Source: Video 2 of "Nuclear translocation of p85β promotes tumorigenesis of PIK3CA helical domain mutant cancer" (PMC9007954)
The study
PI3K is a complex of a catalytic subunit (p110α, encoded by PIK3CA) and a regulatory subunit (p85α or p85β). The authors use human cancer cell lines, xenografts and biochemistry to ask how PIK3CA mutations in the helical domain (such as E545K) or the kinase domain (such as H1047R) affect p85β.

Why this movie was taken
It is one of three live-cell movies of cells carrying two fluorescent fusion proteins, p85β-mCherry (red) and p110α-GFP (green); places where both signals overlap look yellow. The three movies differ in the p110α version: E545K, wild type or H1047R. This one is the wild-type p110α-GFP movie. Fluorescence appears to be overlaid on a grey transmitted-light image, in a single panel. The cell line, frame interval, total duration and scale are not given in the text available, and no nuclear marker is mentioned.

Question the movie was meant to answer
Where are p85β and wild-type p110α in the cell, relative to each other, and does this change over time?

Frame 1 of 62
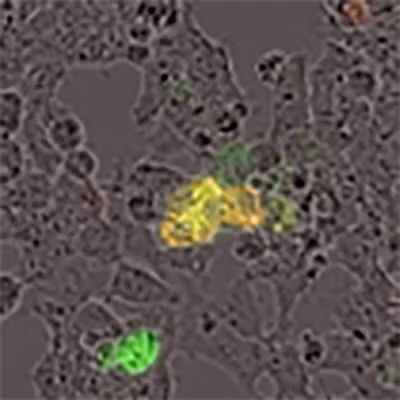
These cultured human cells carry two halves of class IA PI3K: wild-type p110α-GFP, the lipid kinase, and p85β-mCherry, its regulatory subunit. From other work, p85 binds p110α tightly, stabilises it and holds its activity down, and docking of p85's SH2 domains on phosphorylated receptors or adaptors allows activation [PMC5868324]. The active complex makes PIP3 at the plasma membrane. The movie asks whether p85β stays with an unmutated p110α or parts from it, for instance by entering the nucleus. It is the reference for the E545K and H1047R movies.

At the start, the two subunits share the same territory in a compact central group of adjoining cells, which glow with both tags. Their signal is strongest in bands and rims around four dimmer, rounded areas, probably nuclei, which suggests three or four cells, or fewer if some are binucleate. Both tags drop together in these areas, consistent with a mainly cytoplasmic complex, although no nuclear marker confirms this. The balance differs between neighbours, with one richer in p85β and a fainter one richer in p110α, probably because each cell expresses the two constructs at different levels. A separate bright cell shows p110α with little detectable p85β, and most of the surrounding layer shows neither. Overlap at this resolution shows shared location, but cannot prove binding.

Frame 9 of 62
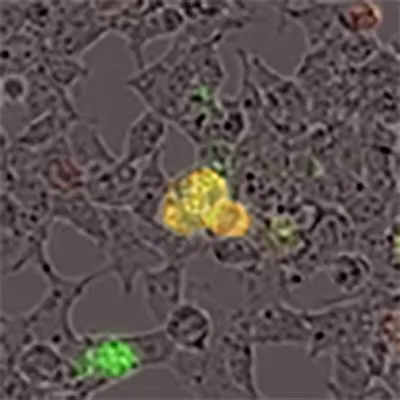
The two subunits stay together while the cells carrying them change shape, so nothing here suggests that p85β is leaving wild-type p110α. The p85β-richer cell of the central group has drawn in against its neighbour and become more compact and rounded. Its centre has filled in for both tags alike, from roughly 60-70% of the rim level to about 80%. Rounding stacks cytoplasm above and below a nucleus and would do this, whereas nuclear entry of p85β alone would raise p85β without p110α. The neighbours still hold both tags around shared dimmer areas, without p85β-only or p110α-only zones.

The cell with p110α and little detectable p85β keeps that imbalance, as do a few weaker cells showing mainly p85β, which fits unequal construct expression better than subunits parting. Around them, unlabelled cells have moved and reshaped the gaps in the layer. This is only the second time point, because the first image is held for eight frames and everything changes in one step. The cells are therefore motile over a probably long interval, and their paths are not recorded. One has a rounded profile, perhaps entering mitosis or loosening its attachment.

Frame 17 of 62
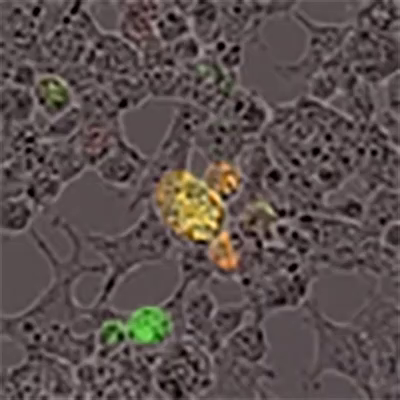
The two subunits still travel together as the expressing cells rearrange. The central group now consists of one large oval cell, or two or more tightly packed ones, carrying both tags, flanked by two smaller p85β-rich bodies. These two have similar p85β-to-p110α balances, and each holds about half the p85β signal of the p85β-richer cell that had rounded up earlier. They may well be its daughters, with division falling between this image and the last; detachment and migration of separate cells remain possible.

The p110α-rich cell has rounded, and the dimmer extension it already had on one side is now a distinct smaller body touching it. That could be a neighbouring cell, an unequal daughter or a shed fragment. p85β stays barely detectable in both, so the imbalance probably reflects expression.

Within the large mass, both tags dip together in rounded areas, probably nuclei, and p85β does not gather there without p110α. The many small dark spots belong to the transmitted-light image and occur in unlabelled cells too, so they do not show vesicles excluding the complex. Another rounded cell, carrying both tags but more p110α, has appeared about three mass-widths away, by migration or new expression.

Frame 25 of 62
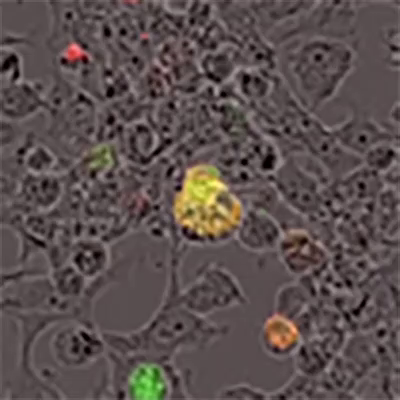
Cells in the group separate, but the two subunits inside them do not. The two small p85β-rich bodies no longer flank the central mass. A rounded p85β-rich cell with a similar amount of p85β now sits well away at the edge of a gap, so it is probably one of them. The dimmer cell between carries only about a fifth of that p85β signal, too little to be the other body. It may instead be the faint double-labelled cell that lay beside the group, although its p110α would then have fallen. The second body may be packed into the mass, but paths are not recorded.

The central mass still carries both tags but is now lobed, with one part richer in p110α than the rest. Tightly packed cells with different expression levels would explain this better than the complex splitting. An oval patch in the mass, a nucleus or large vacuole, is low in both tags, so p85β is not visibly accumulating there without p110α.

The cell with more p110α than p85β that appeared at a distance has probably moved closer, since a cell with nearly the same signal and balance lies less than two mass-widths away. The p110α-rich cell is cut by the field edge, so its smaller companion cannot be judged. A compact body with bright p85β and no detectable p110α has appeared elsewhere. It may be a cell expressing mainly p85β, or dying-cell debris, where mCherry typically outlasts GFP in acidic compartments.

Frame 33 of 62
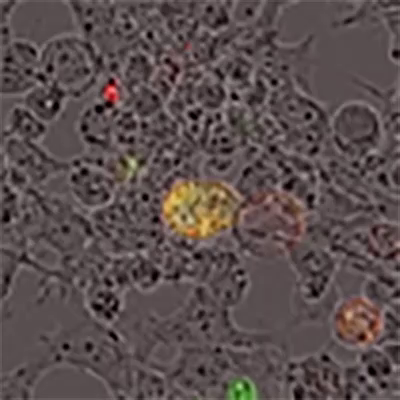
The two subunits remain together as the central cells reorganise again. The mass has settled from a lobed shape into a smooth oval, with both tags brightest around a rounded area low in both, probably a nucleus or large vacuole. p85β is not enriched there relative to p110α. The p110α-rich lobe is no longer distinct, so it was probably a passing overlap or packing of cells, and its loss argues further against lasting separation of the subunits.

A broad, faint, p85β-rich cell now touches the mass. It holds about three times the p85β of the dim cell seen near the gap earlier, so flattening of that cell would not produce it. It may be the second flanking body emerging from the mass and spreading. Its p85β lies mainly in a peripheral band around a large dim centre, and part of that band carries p110α too, so p85β is not accumulating centrally.

The rounded p85β-rich cell keeps its p85β signal but has lost about a third of its p110α, so balance can shift because p110α-GFP falls rather than because p85β moves. The small double-labelled cell has come closer to the mass and is also losing p110α relative to p85β. The compact p85β-only body persists at unchanged size and brightness. The strongly p110α-positive cell at the field edge still lacks clear p85β.

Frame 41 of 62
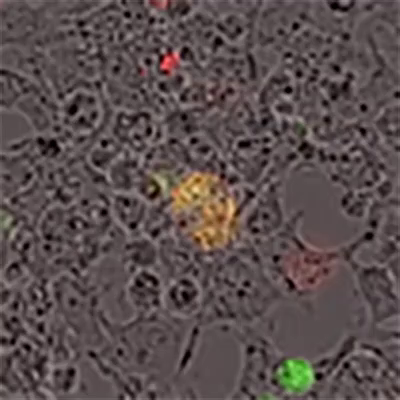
P85β and wild-type p110α still occupy the same cytoplasm while the central mass is reshaped again. The smooth oval has elongated into two joined lobes bending around a flank low in both tags, perhaps a nucleus, a vacuole or an unlabelled cell pressed against it. No p85β-only zone appears there. The balance of the mass has shifted further toward p85β, from about 1.4 to 1.6 in displayed signal, mainly because p110α has fallen. Falling p110α expression, turnover or GFP bleaching could each do this without the subunits separating.

The small double-labelled cell, which had been drawing nearer over the last few images, now touches the mass. Its p110α has dropped while its p85β has held, the same direction of change.

The faint p85β-rich neighbour no longer touches the mass. A smaller cell with a comparable p85β signal but no detectable p110α now sits at the edge of a gap, probably the same cell after retracting and moving. Several labelled cells have shifted in a broadly common direction, so the rounded p85β-rich cell, no longer seen, may simply have been carried out of view.

The p110α-rich cell, now fully in view, is round, with little detectable p85β; a second p110α-positive cell, probably its earlier companion, is just visible at the field edge. The compact p85β-only body has kept its size and brightness, which gives no sign of progressive breakdown.

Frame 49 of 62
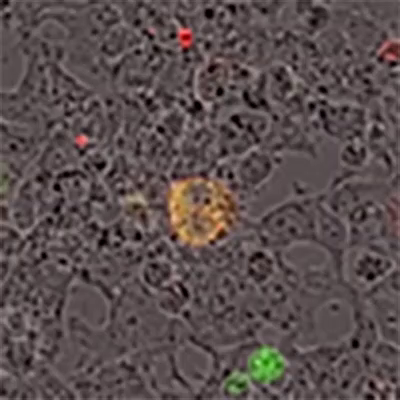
The double-labelled mass has rounded up from its two-lobed shape, and it now gives the clearest view since the start of where the complex sits. Both subunits fill a continuous outer zone around two dim, rounded areas. These may be two nuclei, which would mean a binucleate cell or two tightly packed cells, or one may be a vacuole, since it is much emptier than the other. The dark spots over them are transmitted-light texture shared with unlabelled cells and do not identify nucleoli. In the emptier area p85β is down to about a fifth of its bright level and p110α to under a tenth; in the other both are at roughly 40-50%. p85β is therefore low in both, although a small nuclear fraction could be missed. A small p85β-rich spot at the rim is too isolated to indicate separation.

The dim neighbour carrying both tags has lost contact with the mass but has hardly dimmed. The faint p85β-rich cell has left the edge of its gap, which has been reshaped, and may be the weak signal now at the field border. The smaller p110α-positive cell beside the bright one has come fully into view, also with little detectable p85β. It is probably the companion seen beside that cell earlier, so it looks like a lasting neighbour rather than a shed fragment. Another compact p85β-only body has appeared, and a p85β-only ring has entered at the field edge; their origin is unclear.

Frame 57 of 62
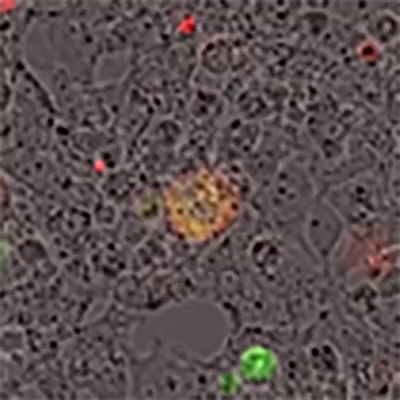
P85β and wild-type p110α remain in the same cytoplasm late in the movie. The double-labelled mass still encloses two adjacent dim areas, but they are less sharply set off than before, as would happen if nuclei or vacuoles moved out of focus or cytoplasm spread over them. Both tags fall together in the clearer, central one, to about 40% of their bright level. The interior as a whole is no richer in p85β than the periphery, the opposite of what nuclear entry of p85β alone would give. The rim facing away from the dim neighbour is richer in p85β, but p110α is still there, so unequal expression in packed cells could explain it. The mass overall now shows about twice as much p85β as p110α signal, with p110α again the tag that has fallen more.

The dim double-labelled neighbour lies close beside the mass again, so its separation was temporary, and its p110α has dropped more than its p85β. The p110α-rich cell and its smaller companion remain side by side, still with little detectable p85β. Unlabelled cells have closed the gap beside the mass while another has opened between it and the p110α-rich pair, so the layer remains motile. A diffuse p85β-rich cell without detectable p110α has come into view, probably the one at the border earlier, and the compact p85β-only bodies persist.

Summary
Class IA PI3K pairs the lipid kinase p110α with a p85 subunit that stabilises and restrains it [PMC5868324]. From other work, unstimulated complexes are mainly cytosolic and act when p85 docks on phosphorylated receptors or adaptors at the membrane. The movie is eight time points, each held for about eight frames, so paths and divisions between them are not recorded. Cells co-expressing p85β-mCherry and wild-type p110α-GFP kept both in the same apparently cytoplasmic territory while changing shape. At frame 1, adjoining cells carried both tags around four dimmer, probably nuclear areas. By frame 17 an oval mass was flanked by two p85β-rich bodies, each with about half the p85β of a cell that had rounded up at frame 9, so perhaps its daughters; they had left its sides by frame 25. The mass became a smooth oval (33), two-lobed (41), then round (49 to 57). A small double-labelled cell apparently approached it from frame 17, touched it by 41 and stayed close. The displayed p85β-to-p110α ratio of the mass rose from about 1.1 to 2.0, mainly as p110α fell. Cells expressing mainly one construct persisted alongside in a motile layer. No stimulus was described, and the frames show no switch to the membrane or nucleus.

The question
The movie answers partly. Where both were expressed, p85β and wild-type p110α largely shared the cytoplasm throughout, and their signals varied together across the mass. Its interior was never clearly richer in p85β than its periphery. Frames 1 and 49 are the best tests, with both tags low in rounded dim areas; such areas recur in the other images, though some may be vacuoles. The sharing did not visibly change, but the p85β-to-p110α balance did. In one same-format companion movie (Video 3), the central cell ends with an interior more than twice as rich in p85β, relative to p110α, as its rim, so this kind of image can reveal such a zone; the central double-labelled cells of the other (Video 1) show none in the images examined. The mutants are not labelled in the files, so I do not assign them. Overlap cannot prove binding, no nuclear marker excludes a small nuclear pool, and only a few cells carried both tags.

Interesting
First, p110α-GFP signal fell more than p85β-mCherry in several unrelated cells. In the mass, mean p110α dropped about 60% and p85β about 27% between frames 1 and 57. The small double-labelled cell shifted the same way, and the p110α-rich cell with its companion lost about half its total p110α without widespread saturation, while a compact p85β-only body stayed constant from frame 25. A shared cause such as GFP bleaching, falling expression or faster p110α turnover fits better than release of p85β in one cell. Confidence is high in the displayed drift and low in its cause; image at a lower light dose, swap the tags, and block protein synthesis.

Second, some cells kept strong p110α with little detectable p85β. Since p110α needs a regulatory subunit for stability [PMC5868324], endogenous p85 probably supports it, or the tag stabilises it. Confidence is high in the imbalance and low in the explanation; immunoprecipitate p110α-GFP from sorted cells, then deplete endogenous p85α and p85β.

Third, compact p85β-only bodies were absent at first, one was present from frame 25 and others by frames 49 to 57. The best followed kept its size and brightness across five images. They may be dying cells or engulfed debris, where acid quenches GFP and spares mCherry, or drifting cells expressing mainly p85β. Confidence is low; add lysosome and caspase reporters, neutralise lysosomes, and image mCherry alone.

